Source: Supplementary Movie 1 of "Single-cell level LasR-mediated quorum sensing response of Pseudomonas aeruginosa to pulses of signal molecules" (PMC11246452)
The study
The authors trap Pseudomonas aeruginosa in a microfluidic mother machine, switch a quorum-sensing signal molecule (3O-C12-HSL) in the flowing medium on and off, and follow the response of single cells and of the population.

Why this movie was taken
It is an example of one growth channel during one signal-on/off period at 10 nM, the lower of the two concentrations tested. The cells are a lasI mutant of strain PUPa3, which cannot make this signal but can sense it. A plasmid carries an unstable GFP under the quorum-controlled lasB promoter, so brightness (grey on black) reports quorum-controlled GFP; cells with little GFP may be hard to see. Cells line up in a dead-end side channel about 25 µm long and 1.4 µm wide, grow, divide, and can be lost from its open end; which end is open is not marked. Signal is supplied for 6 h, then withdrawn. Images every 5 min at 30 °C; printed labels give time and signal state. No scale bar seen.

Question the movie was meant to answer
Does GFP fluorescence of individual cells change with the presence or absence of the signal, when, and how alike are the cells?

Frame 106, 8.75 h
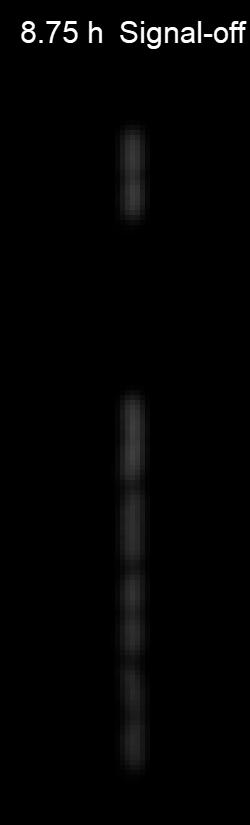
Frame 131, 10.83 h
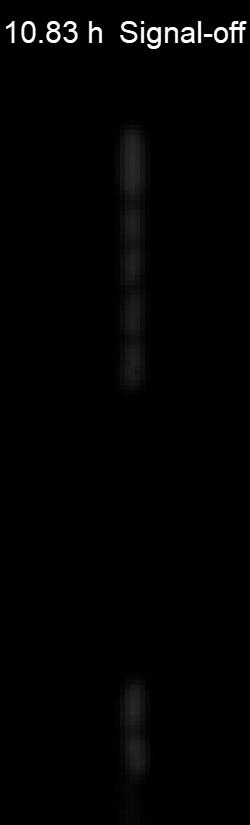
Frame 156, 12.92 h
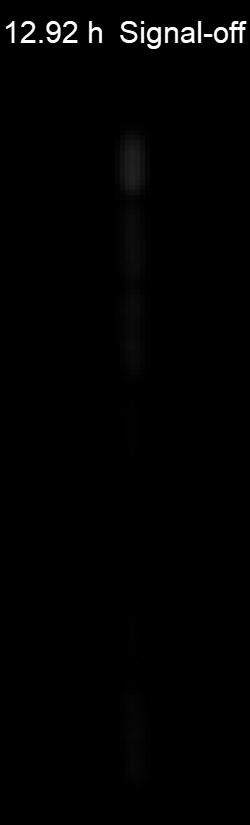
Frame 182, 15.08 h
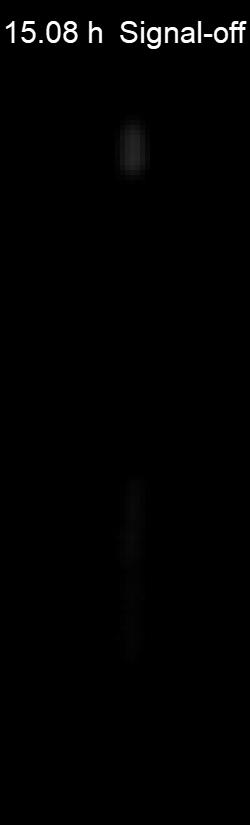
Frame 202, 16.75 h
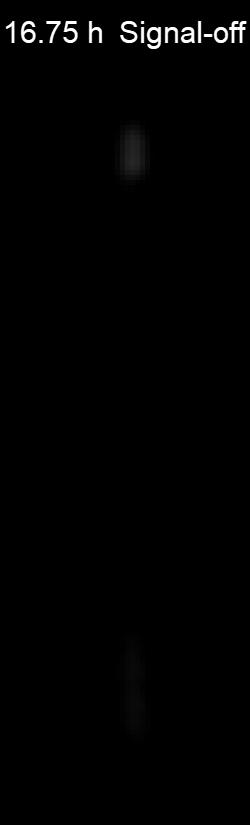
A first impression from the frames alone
A non-growing cell stops losing its unstable GFP and keeps it for over four hours. Seen: this cell stops lengthening at about 10.3 h and its GFP first declines. From about 12.3 h to 16.75 h its GFP is nearly constant, while growing cells fade to near the detection limit. With no growth there is no dilution, so only proteolysis or leakage should clear it. Inference: ATP-dependent degradation may have failed in an energy-depleted or dying but intact cell, or weak synthesis may balance degradation. Such a cell looks quorum-active without being so, which would bias single-cell estimates of who stays on.

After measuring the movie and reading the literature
A shrinking, stalled bacterium stops losing its GFP
One bacterium stopped growing, kept losing its short-lived green protein for about two hours, then shrank by roughly a third and held the remaining green signal almost unchanged for about three and a half hours while its neighbours went dark.

What is missing comes first: nothing in these files tests whether the cell was alive, had energy or was making protein. The finding rests on one cell in one movie, and the only other movie does not repeat the full sequence (0 of 1).

These cells carry an unstable GFP reporting quorum-controlled expression. After signal withdrawal, growing cells dim by dilution and breakdown. The cell at the closed end behaved differently. It stopped lengthening at about 10.3 h and for two hours lost GFP at 0.22 per hour with no growth, so clearance still worked. From 11.8 to 13.4 h it shortened, reaching about 35% in all. Its mean brightness bottomed near 12.1 h and rose a little because the cell got smaller. From 13.4 h to the end total GFP was flat: 99% left, where the paper's breakdown rate predicts 69%. Neighbours went on fading. A position shift, repeated frames and saturation do not explain this.

The timing is looser than I first thought. Shrinkage began 0.6-1.1 h before clearance slowed, and GFP loss was fastest early in the shrinkage, so leakage may have contributed. Only the end of the two changes coincides.

The cause is inferred. The best reading is a dormant or dying cell in which both synthesis and breakdown largely ceased. A living dormant cell with weak balanced synthesis is a serious rival. In the nearest paper that I opened besides the source, small non-growing E. coli stayed GFP-bright while dead unlysed cells had none, and its authors inferred active promoters (PMC5738893). That weighs against death here. A breakdown-resistant GFP fraction is also possible.

Movie 2 has a short bright cell that held its brightness for about three hours and then declined at 0.10 per hour without shrinking; it retained GFP but was not frozen. In the paper, 2 of 16 plotted 10 nM channels have clearly flat raised traces, but other undivided lineages keep declining. The QS-on fraction at 10 nM stays near 2% from about 11 to 17 h, and the text notes a small related group staying on and slower switching. Whether such cells are stalled is unknown, and at 2% any bias in population averages would be small.

What remains new is the timed order in one untreated cell: arrest, continued clearance, shrinkage, plateau. A viability dye with a stable second reporter, scored over many channels, would decide it.

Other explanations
1. Living dormant (VBNC-like) cell with weak synthesis balancing breakdown: about 25%. For: PMC5738893 reports small, rounded, GFP-bright non-growing cells and infers an active promoter; the source models slow LasR-DNA release (16). Against: needs balance within about 1%/h for 3.6 h, beginning 7 h after signal removal.
2. Breakdown-resistant GFP fraction (clipped, untagged or aggregated): about 15%. For: decay to a plateau; Fig. S8 levelling. Against: about half of the 9.9 h total remains, a large share.
3. Autofluorescence of a failing cell: about 10%. For: single colour channel. Against: starting level about 2 and neighbours about 3 versus 27; it would have to offset the GFP loss exactly.
4. Artefact (unseen septum, tilt, focus, display): about 5%. Against: smooth shortening over 1.6 h, width about 22 px, continuous fixed-window total (25, 37, 41).
5. Only loss of dilution with normal breakdown: rejected for this cell (0.99 versus 0.69), though it fits the Movie 2 cell's late 0.10/h fall (24).

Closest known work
PMC11246452 (source, opened): same strain and reporter; flat traces and persistent QS-on cells; explained as slow decay, no link to arrest or shrinkage found.
PMC5738893 (opened, keyword passages): E. coli in a mother machine after ampicillin. Non-growing VBNC cells were smaller and rounded and kept high GFP at 24 h; dead unlysed cells had none. Same: small, non-growing, bright cell beside dimmer growing ones. Different: drug-treated, GFP lifetime about 8 h, not a quorum reporter; the authors infer active promoters, and in the passages read no switch from clearance to plateau is described. Left as new: only the timed order in one untreated P. aeruginosa cell.
Abstract openings only: PMC3869158 (E. coli GFP loss on bursting); PMC13639054 (starved E. coli arrested but alive, 27); PMC7193368 (blue/violet light arrests B. subtilis, a possible cause, 27); PMC3511798 (ssrA-tag degradation and temperature, 26); PMC10746200 (las heterogeneity, 29).
Papers on the original unstable GFP and GFP fate in starved Pseudomonas were searched for and not returned (32, 33).

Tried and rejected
- Simple loss of dilution: rejected for this cell.
- Shrinkage and end of clearance as simultaneous: my own earlier reading, not upheld by change-point fits.
- Position shift or repeated frames as cause: no.
- Matching Movie 1 to Fig. 1 or a Fig. S1 panel: no secure match.
- Movie 2 tracker joined two bright cells across frames 185-188; only frames 190-250 were used for the second.
- All undivided cells freeze: contradicted by c3 and c9 in Fig. S1/S3, which keep declining.

